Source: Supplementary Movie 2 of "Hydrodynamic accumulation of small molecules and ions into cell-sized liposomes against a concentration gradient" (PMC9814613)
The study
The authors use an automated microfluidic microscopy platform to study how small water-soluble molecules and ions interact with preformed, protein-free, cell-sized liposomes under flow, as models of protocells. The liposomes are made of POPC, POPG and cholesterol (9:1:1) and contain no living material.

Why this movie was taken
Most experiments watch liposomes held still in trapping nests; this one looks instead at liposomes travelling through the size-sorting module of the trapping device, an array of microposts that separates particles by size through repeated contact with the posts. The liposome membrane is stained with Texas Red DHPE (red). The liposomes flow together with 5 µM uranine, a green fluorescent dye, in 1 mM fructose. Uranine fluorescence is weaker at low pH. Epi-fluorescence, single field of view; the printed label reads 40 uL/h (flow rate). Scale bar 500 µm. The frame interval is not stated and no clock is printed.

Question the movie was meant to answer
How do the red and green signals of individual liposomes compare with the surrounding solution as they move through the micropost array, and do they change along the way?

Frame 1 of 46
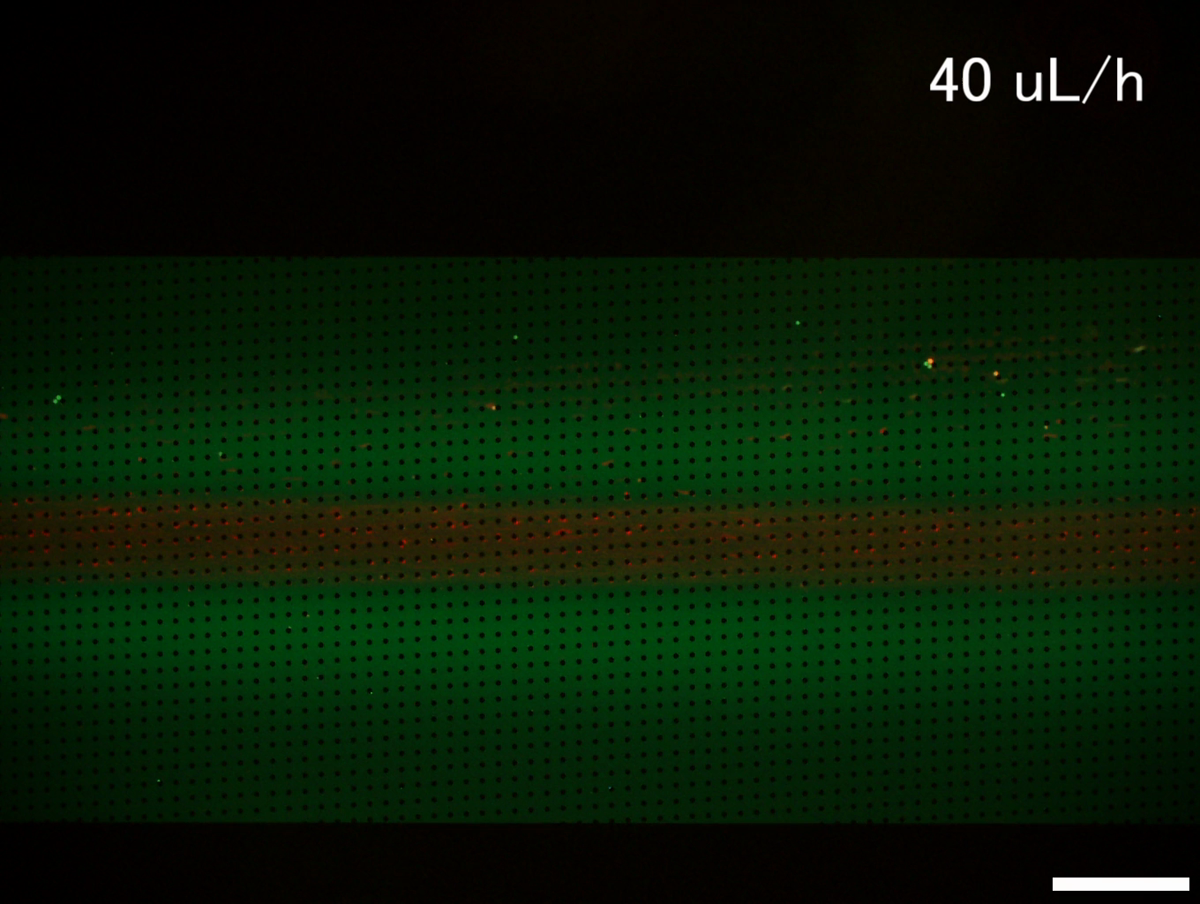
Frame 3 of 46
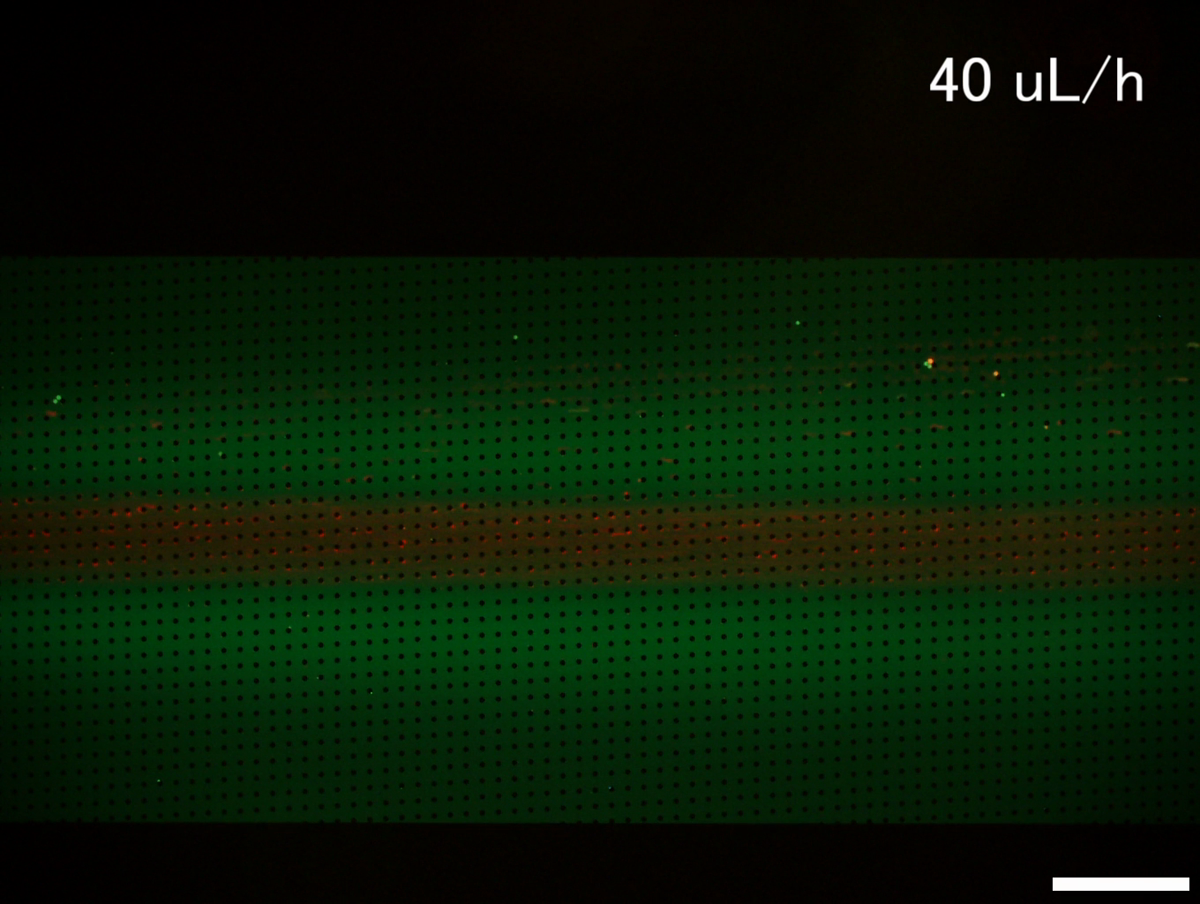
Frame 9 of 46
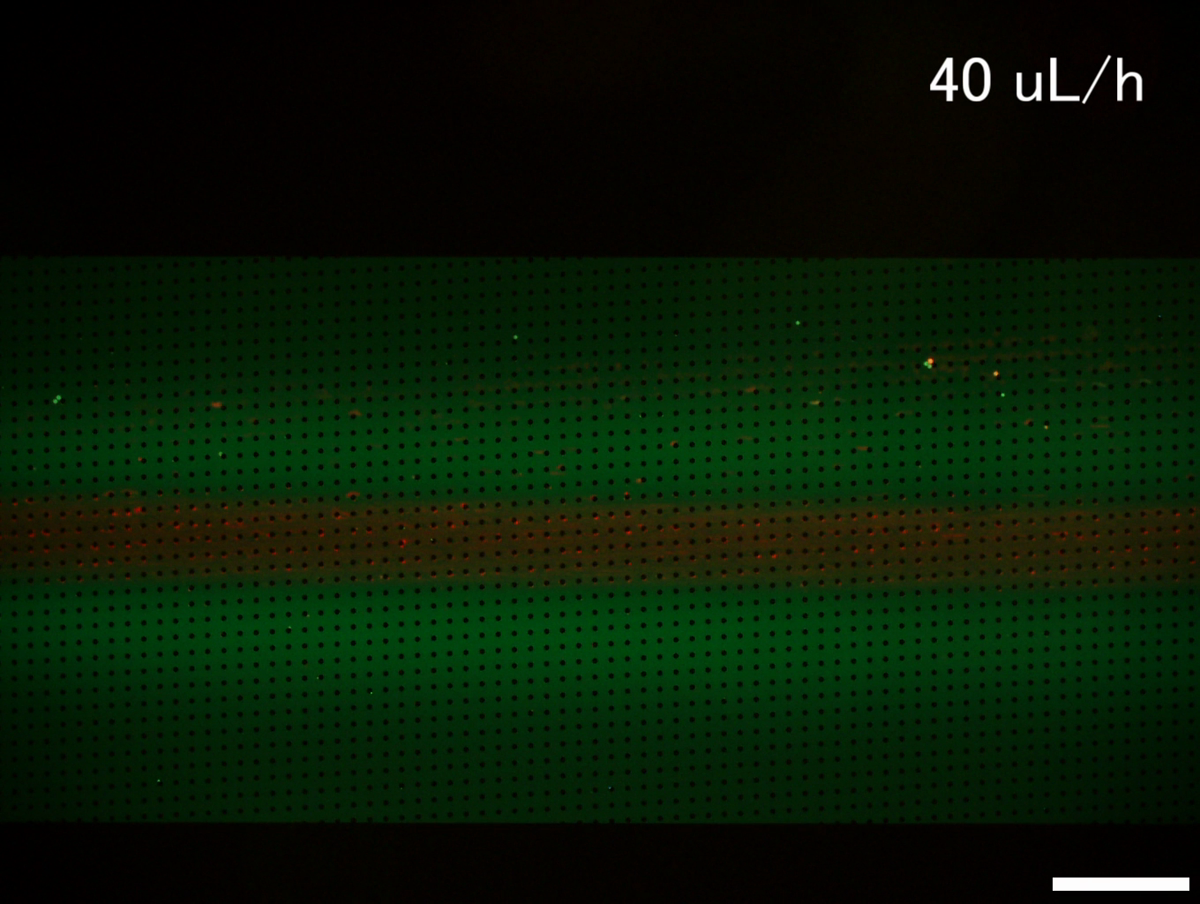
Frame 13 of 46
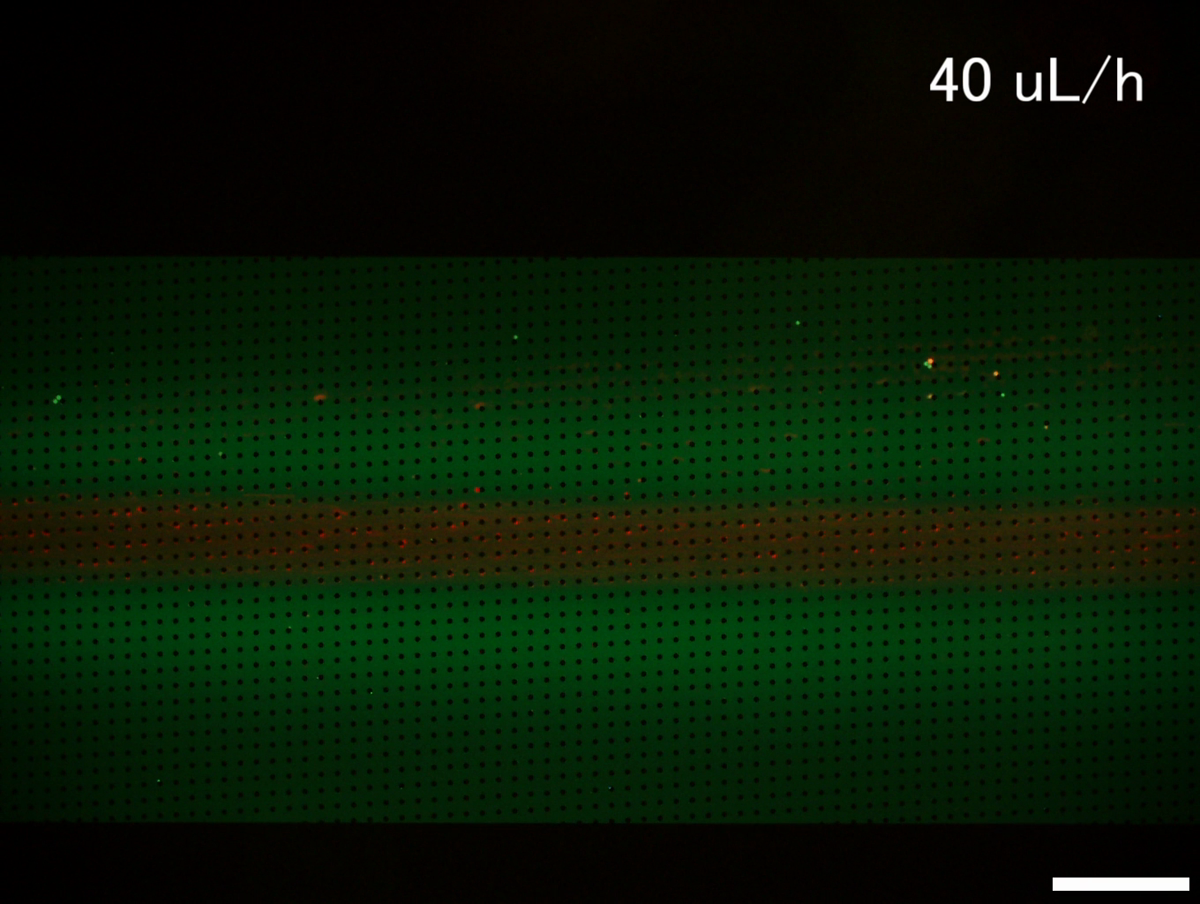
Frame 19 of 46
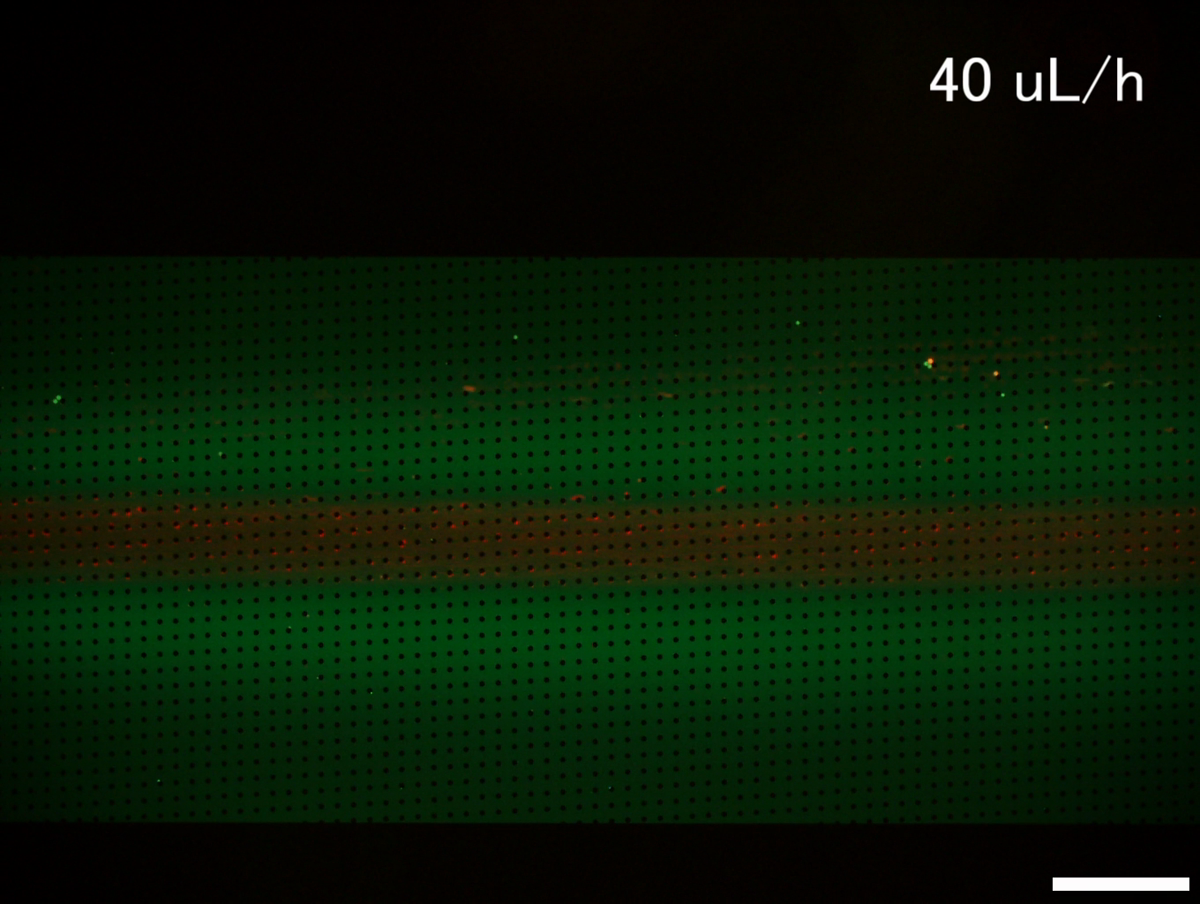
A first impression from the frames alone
The uranine gain is gradual and does not visibly saturate or jump. Seen: the ratios in the notes climb by a broadly similar amount over successive stretches of the track, with no sudden step at any post contact or on passing adhered dye-bright particles. Inference: a steady rise argues against one rupture-and-reseal event or capture of debris, and for slow permeation, many small post-induced leaks or progressive binding. The absence of a plateau at parity is the odd part, because simple permeation should slow as it approaches the bath level.

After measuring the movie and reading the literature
Passing liposomes brighten smoothly, but may level off
In a movie of lipid bubbles flowing through posts, 10 of the 11 that could be tested gained green signal without a large jump, but several show hints of levelling off, so the claim that the gain never saturates is not supported.

The finding holds two claims: that liposomes gain dye signal smoothly, and that the gain shows no plateau. The tests that would settle mechanism, several flow rates and longer tracks, cannot be run here, and the plateau test went against the finding.

I regressed each liposome's green excess on its red membrane signal, which cancels uneven lighting. The ratio rises in 21 of 25 tracks. Only 11 are clean enough to reveal a jump of half the gain; in all 11 a line beats a single jump, and 10 of 11 need no added step, while one is flagged. The bright outer liposome rises from zero to about 0.51 along a line, and a 10% jump would have been found 93% of the time. One rupture is therefore excluded as its main source. The adhered bright particle keeps its green as this liposome passes, arguing against debris capture. At 1.6 posts per frame, small leaks at each contact look the same as continuous permeation.

The bright liposome's gain is not a lighting artefact. An adhered object kept constant red for 22 frames, and the liposome's absolute green rose while nearby bath green fell. Six of seven other lane 1-2 tracks away from the right edge do likewise. But all six lane 3-4 tracks, and both lane 2 tracks reaching that edge, lose absolute green, so falling bath brightness may create much of their apparent gain. The comparison liposomes are weaker support than they look.

A plateau is flagged in 7 of 25 tracks, 3 of the 11 clean ones, the bright liposome only marginally. Its corrected slope falls from 0.043 per second to 0.011-0.020 near the end, with errors near 0.01, and two measures disagree on whether it is flat. One released liposome travels the same lane with a flat ratio of 0.41-0.42.

The source paper already says liposomes here 'gradually' became green and plots three profiles matching this liposome. Its trapped liposomes end above bath and flatten over minutes, and its model has intake faster than release. Slowing at parity is thus not expected, and the missing plateau there is a false puzzle (inference).

The other two movies contain only beads. Seen: a smooth gain in most testable tracks. Untested: whether contact, time or position drives it, and whether signal is inside or on the membrane. Verdict: a smooth gain, already in the paper; 'no saturation' is unsupported; early levelling off is a weak lead.

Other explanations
1. Falling bath green makes a constant liposome look brighter. For A at most 17 of a peak gain near 50, so about a third; for dim inner lanes possibly most. Sole cause for A: 3%.
2. Uneven illumination. Explains at least part of A's raw-green plateau; the ratio cancels it and the released liposome is flat. Sole cause of the rise: 3%.
3. One rupture-and-reseal event. A line beats one step in 11 of 11 testable tracks; one track may include a partial step. In 3 of 25 tracks a single step fits better, all low-powered. For A: 2%.
4. Debris capture. The adhered particle's green is 19,765±309 before and 19,615±52 after A passes, and most gain precedes it. A step of 0.02 (unsupported) to 0.08 (with flat tail) there is metric-dependent. Real contribution: 5%.
5. Many small contact leaks rather than continuous permeation. Not distinguishable.
6. Surface or membrane binding. Not distinguishable here; the paper argues against it from confocal profiles of trapped liposomes.
7. Crosstalk. A's ratio starts at 0.00, so negligible.
8. Internal pH change. Untested in this movie.

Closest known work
PMC9814613 (source, opened) is nearest: same movie, same gradual gain, three time points for one liposome. Left as new: only a per-frame trace, a step limit, and a weak hint of early levelling off. PMC12415194 (opened in part): graded versus all-or-none leakage by peptides; shares the kinetic reasoning, but release in populations without flow. PMC11189546 (search abstract only): about 90% calcein loss in 24 h without visible disruption; far slower and passive. PMC8951003 (search abstract only): post-array sorting of bacteria, no dye uptake. Six searches found no uptake trace for vesicles crossing posts.

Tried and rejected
Dividing by local bath green as a flat-field: bath green falls to under half toward the wall while A's red barely changes in mid-field. Illumination map fitted to liposome red: x, y and lane too entangled, implausible values, not used. Saturating exponential over A's whole track: not preferred; time constants below about 50 s fit worse than a line. Staircase simulation (2-8 randomly timed steps) raised residuals but does not exclude many regular small steps. Not runnable: separating time from post number (one flow rate), following liposomes past the field for a ceiling, independent flat-field image. Step and plateau tests were extended to all 25 tracks; 14 of 25 are too noisy to judge.

